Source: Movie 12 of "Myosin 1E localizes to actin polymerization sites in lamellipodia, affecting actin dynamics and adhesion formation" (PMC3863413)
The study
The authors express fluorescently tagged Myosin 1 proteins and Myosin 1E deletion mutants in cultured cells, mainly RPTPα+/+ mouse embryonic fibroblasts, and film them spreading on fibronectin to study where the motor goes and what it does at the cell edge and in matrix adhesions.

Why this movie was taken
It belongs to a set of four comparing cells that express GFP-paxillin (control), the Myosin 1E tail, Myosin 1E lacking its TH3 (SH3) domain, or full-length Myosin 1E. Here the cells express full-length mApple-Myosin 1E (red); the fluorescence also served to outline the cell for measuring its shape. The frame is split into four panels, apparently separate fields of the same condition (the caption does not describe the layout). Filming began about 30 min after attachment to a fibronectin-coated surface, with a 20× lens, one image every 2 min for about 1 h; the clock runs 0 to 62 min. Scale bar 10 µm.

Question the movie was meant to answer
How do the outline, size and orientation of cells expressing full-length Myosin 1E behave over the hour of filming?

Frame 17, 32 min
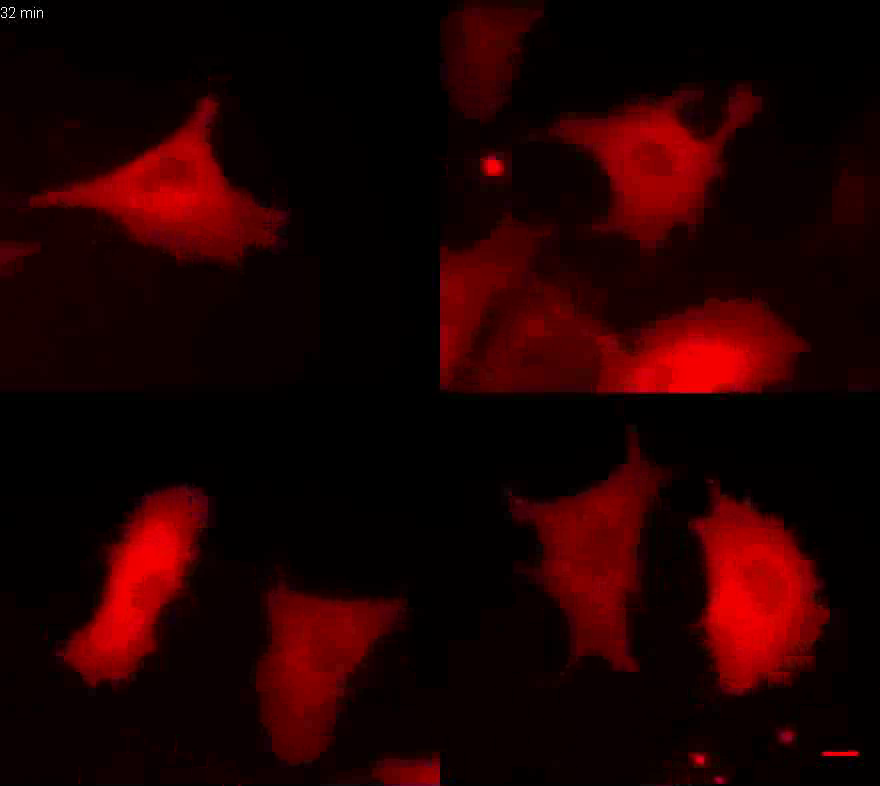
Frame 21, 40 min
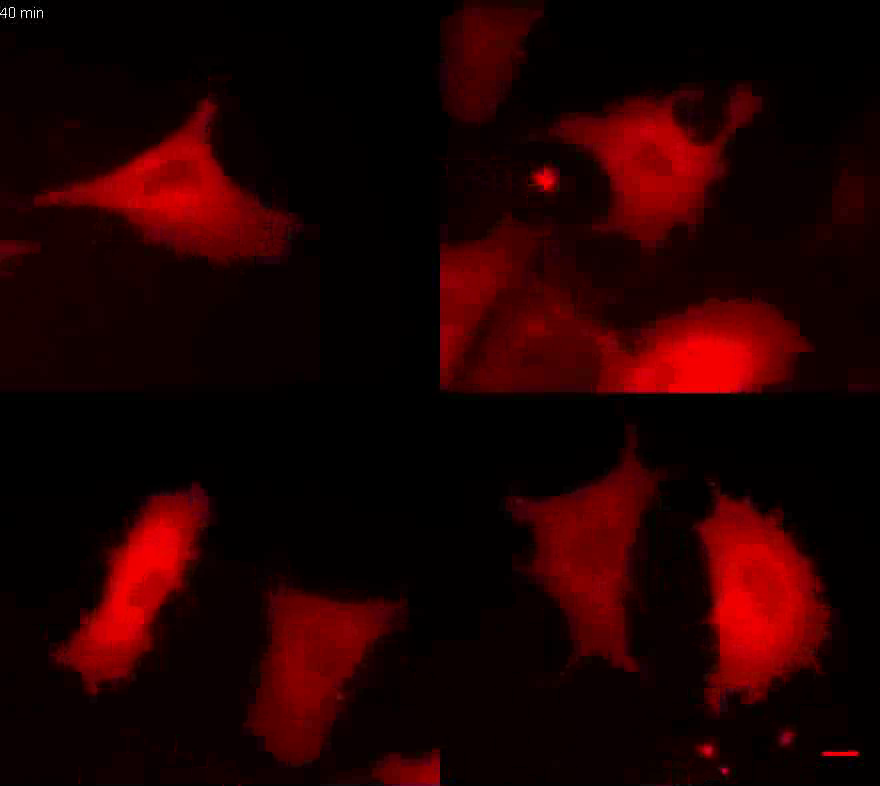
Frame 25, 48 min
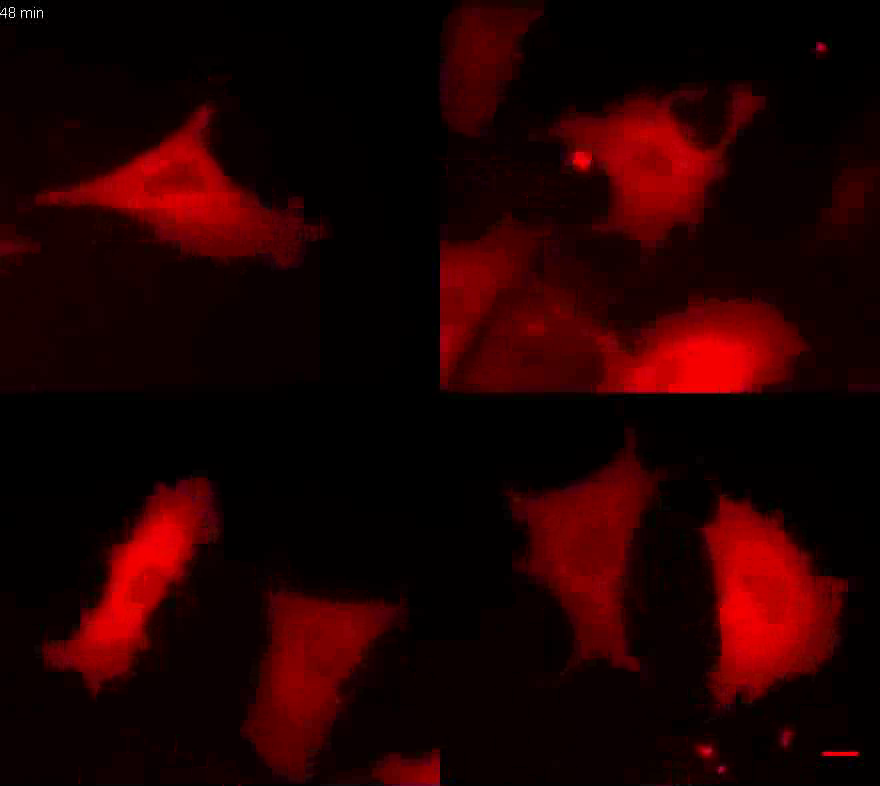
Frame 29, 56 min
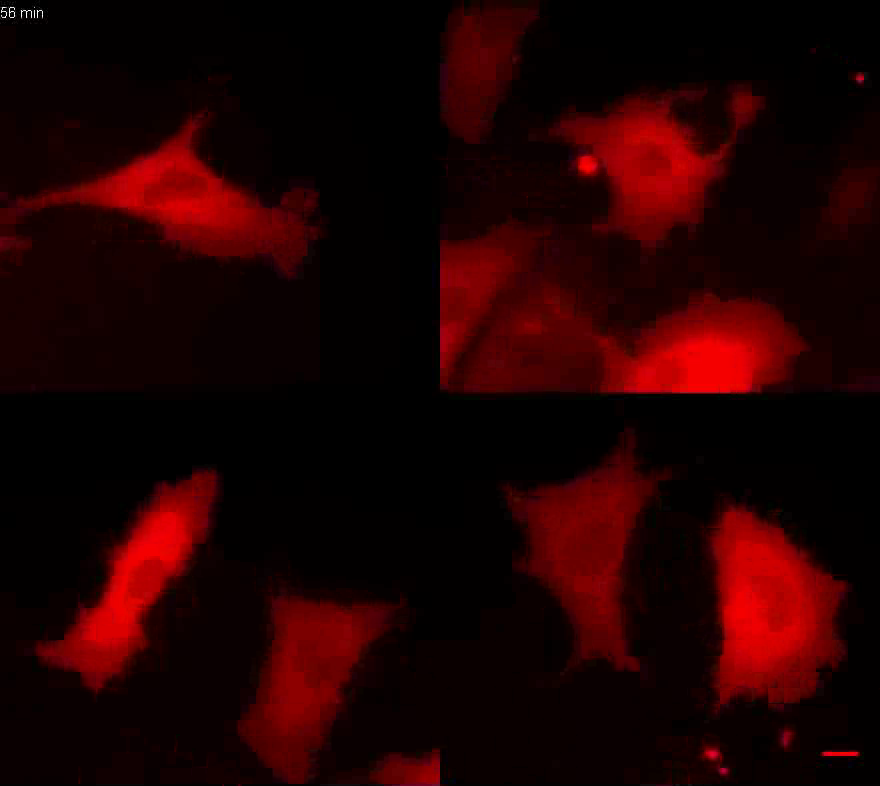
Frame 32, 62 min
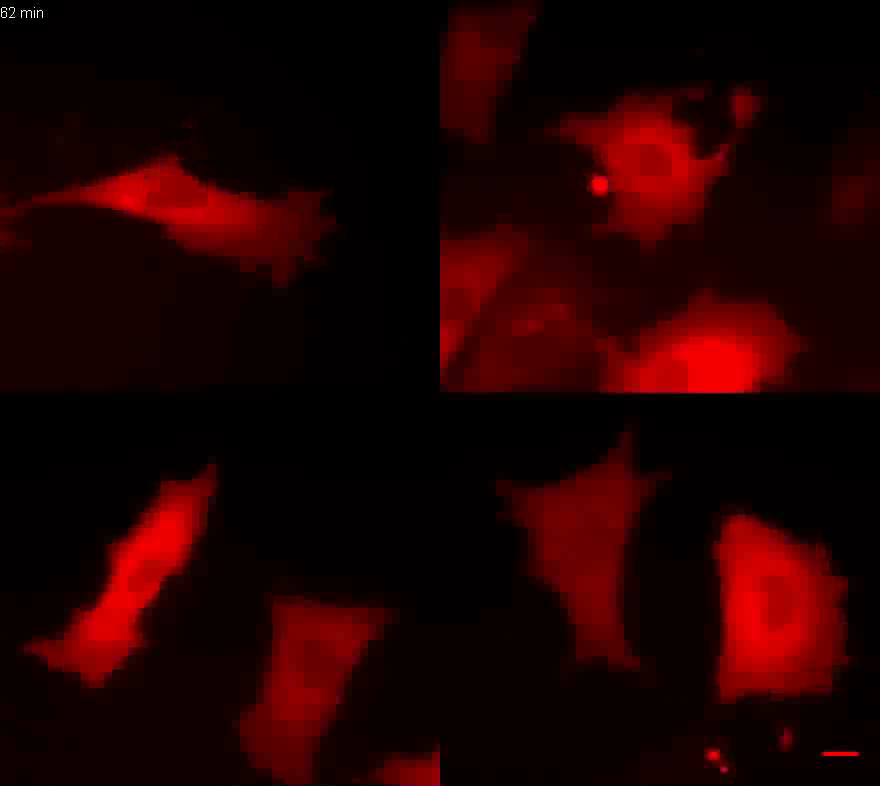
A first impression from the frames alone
A small bright body travels about 40 µm almost straight to the star-shaped cell, then stops against it. The notes never mention it. The frames show a compact bright body entering at about 26 min, moving toward the star-shaped cell at roughly 2 µm/min (my estimate from the contact sheets and scale bar), and arriving by about 46 min. It then stays almost fixed beside the cell to the end, shifting slightly at 62 min. Arrest at a cell edge after a steady approach is unlike simple passing debris. It could be a fluorescent cell fragment or small rounded cell captured by the fibroblast, cargo hauled in along an arm or retraction fibre too thin to see, or debris carried by another cell. The faint end of an arm shortening in the same period fits hauling, but no tether is resolved. Passive drift that ends by sticking is the plain alternative.

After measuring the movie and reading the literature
Drifting fluorescent debris lodges against a cell
A bright body about 5.5 µm wide drifts about 39 µm in 18 minutes and then lingers loosely against a cell; 6 of 10 other loose bodies tracked in the same set of movies also drift, so chance capture of floating debris is the likeliest reading, although its cause and depth could not be tested.

What cannot be tested comes first. The movie has no depth, transmitted light or flow tracer, so what moves the body and what it is are inferred. No other tracked body repeats the full sequence with proven contact.

The event itself is real, once. A compact, saturated body about 5.5 µm across enters the star-shaped cell's field at about 26 min, covers 38.5 µm net from 28 to 46 min at 2.1 µm/min with straightness 0.89, and reaches the cell flank. Stage drift (≤0.2 px) and codec ghosts are excluded. The rightward bias is strong (t = 8.3); sideways steps scatter by about 2 µm. After contact it stays within about 3 µm for ten minutes, then slides about 7 µm along the margin.

The reading that the cell hauls in or specifically captures cargo is not supported. No thin fibre is resolved, the arm does not shorten in step, and the margin stays put. These negatives are weak alone: compression blunts edges, and a broad dim band ahead of the body in two frames is unexplained, probably block glow.

Comparison cases weigh more. Of 10 other loose bodies tracked in this movie and Movies 9-11, 6 drift more than 15 µm net, all with a rightward component. One in this movie runs straight (0.88) at up to 7.7 µm/min and leaves uncaught. Another, in the star-shaped cell's own field, moves away from that cell. Movie 9 has a slow one, Movie 11 one crossing open space, Movie 10 one jumping about 124 µm. A second Movie 10 body appears to drift in, pass over a cell's thin edge and linger nearby; its identity between frames is inferred and its contact with the cell is uncertain. Against a simple flow, 4 of 10 bodies hardly move and speeds vary widely.

I conclude that a fluorescent fragment or dead-cell remnant drifted in the medium and lodged weakly against the cell, about 80% likely. Carriage by a dim neighbour, crawling and hauling share the rest. Scatter of Brownian order near a wall fits but does not prove this.

The passages read, Fig. 5 and the supplement text do not mention the body. Floating of loose cells in imaging dishes is known (PMC6706139), and fibroblasts can engulf dead cells; engulfment is not shown here. What remains is one incident, a nuisance of the preparation.

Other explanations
Hauling along an unresolved fibre or nanotube (about 0.05). For: directed approach ending at the cell; an unexplained broad dim band ahead of the body in frames 20 and 22; compression could hide a fibre. Against: no thin line resolved; sideways wander of 2.15 µm per step; arm tip and margin static during the approach; late 7 µm slide.

Self-propelled small cell or fragment (about 0.05). For: 2 µm/min is possible for a living fragment. Against: it stays round with constant diameter and no visible protrusion.

Carriage on or in a dim neighbouring cell (about 0.1). For: dim cells and background surround the path. Against: no moving outline accompanies it, but the codec erases faint detail.

Engulfment after arrival is a separate question and is not shown. Stage drift and codec artefact are excluded as causes of the motion.

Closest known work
Nearest opened: PMC6706139, non-adherent Jurkat cells float through the dish during imaging unless held by agarose. Same: a loose cell-sized object drifts during live imaging. Differs: living cells, and no adherent cell stops them. What is left as new is one incident of a drifting body lodging at a fibroblast, which carries no new principle.

PMC5712531 (abstract passage opened): fibroblasts have long been known to engulf apoptotic cells. Here only contact is seen.

PMC6425032 (passages opened): EGFP-myo1e at phagocytic cups of macrophages taking up 6 µm IgG beads. Same motor and target size; no cup or uptake is seen here.

PMC4490561 (title and abstract only): apoptotic monocytes shed bodies; a possible kind of source.
PMC6689027 and PMC6750930 (titles and abstracts only): filopodia pulled by beads, and particles left by filopodia; neither describes a 40 µm haul.

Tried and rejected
Stage drift: ≤0.2 px.
Codec ghost: rejected.
Cell advancing to meet the body: margin at rows 180-190 within about 2 px, frames 14-30; edges are blunted by compression.
Arm shortening in step with the approach: not seen.
Tether: no thin line; broad dim band ahead in frames 20 and 22 unexplained.
Pure Brownian motion: rejected by the x bias, t = 8.3.
One uniform flow: not shown; 4 of 10 other bodies nearly stationary.
Exact replicate of arrest with contact: 0 of 10; one possible case without proven contact.
Corrections: my first report said Movie 9 bodies were near-stationary; tracked, one drifts 23 µm in an hour. Movie 10 speeds in a check used a 15 px bar and were redone with the 12 px bar in a check.
The automatic spot list for other movies was cluttered and truncated, so bodies were hand-seeded and the 10 are not a complete census.

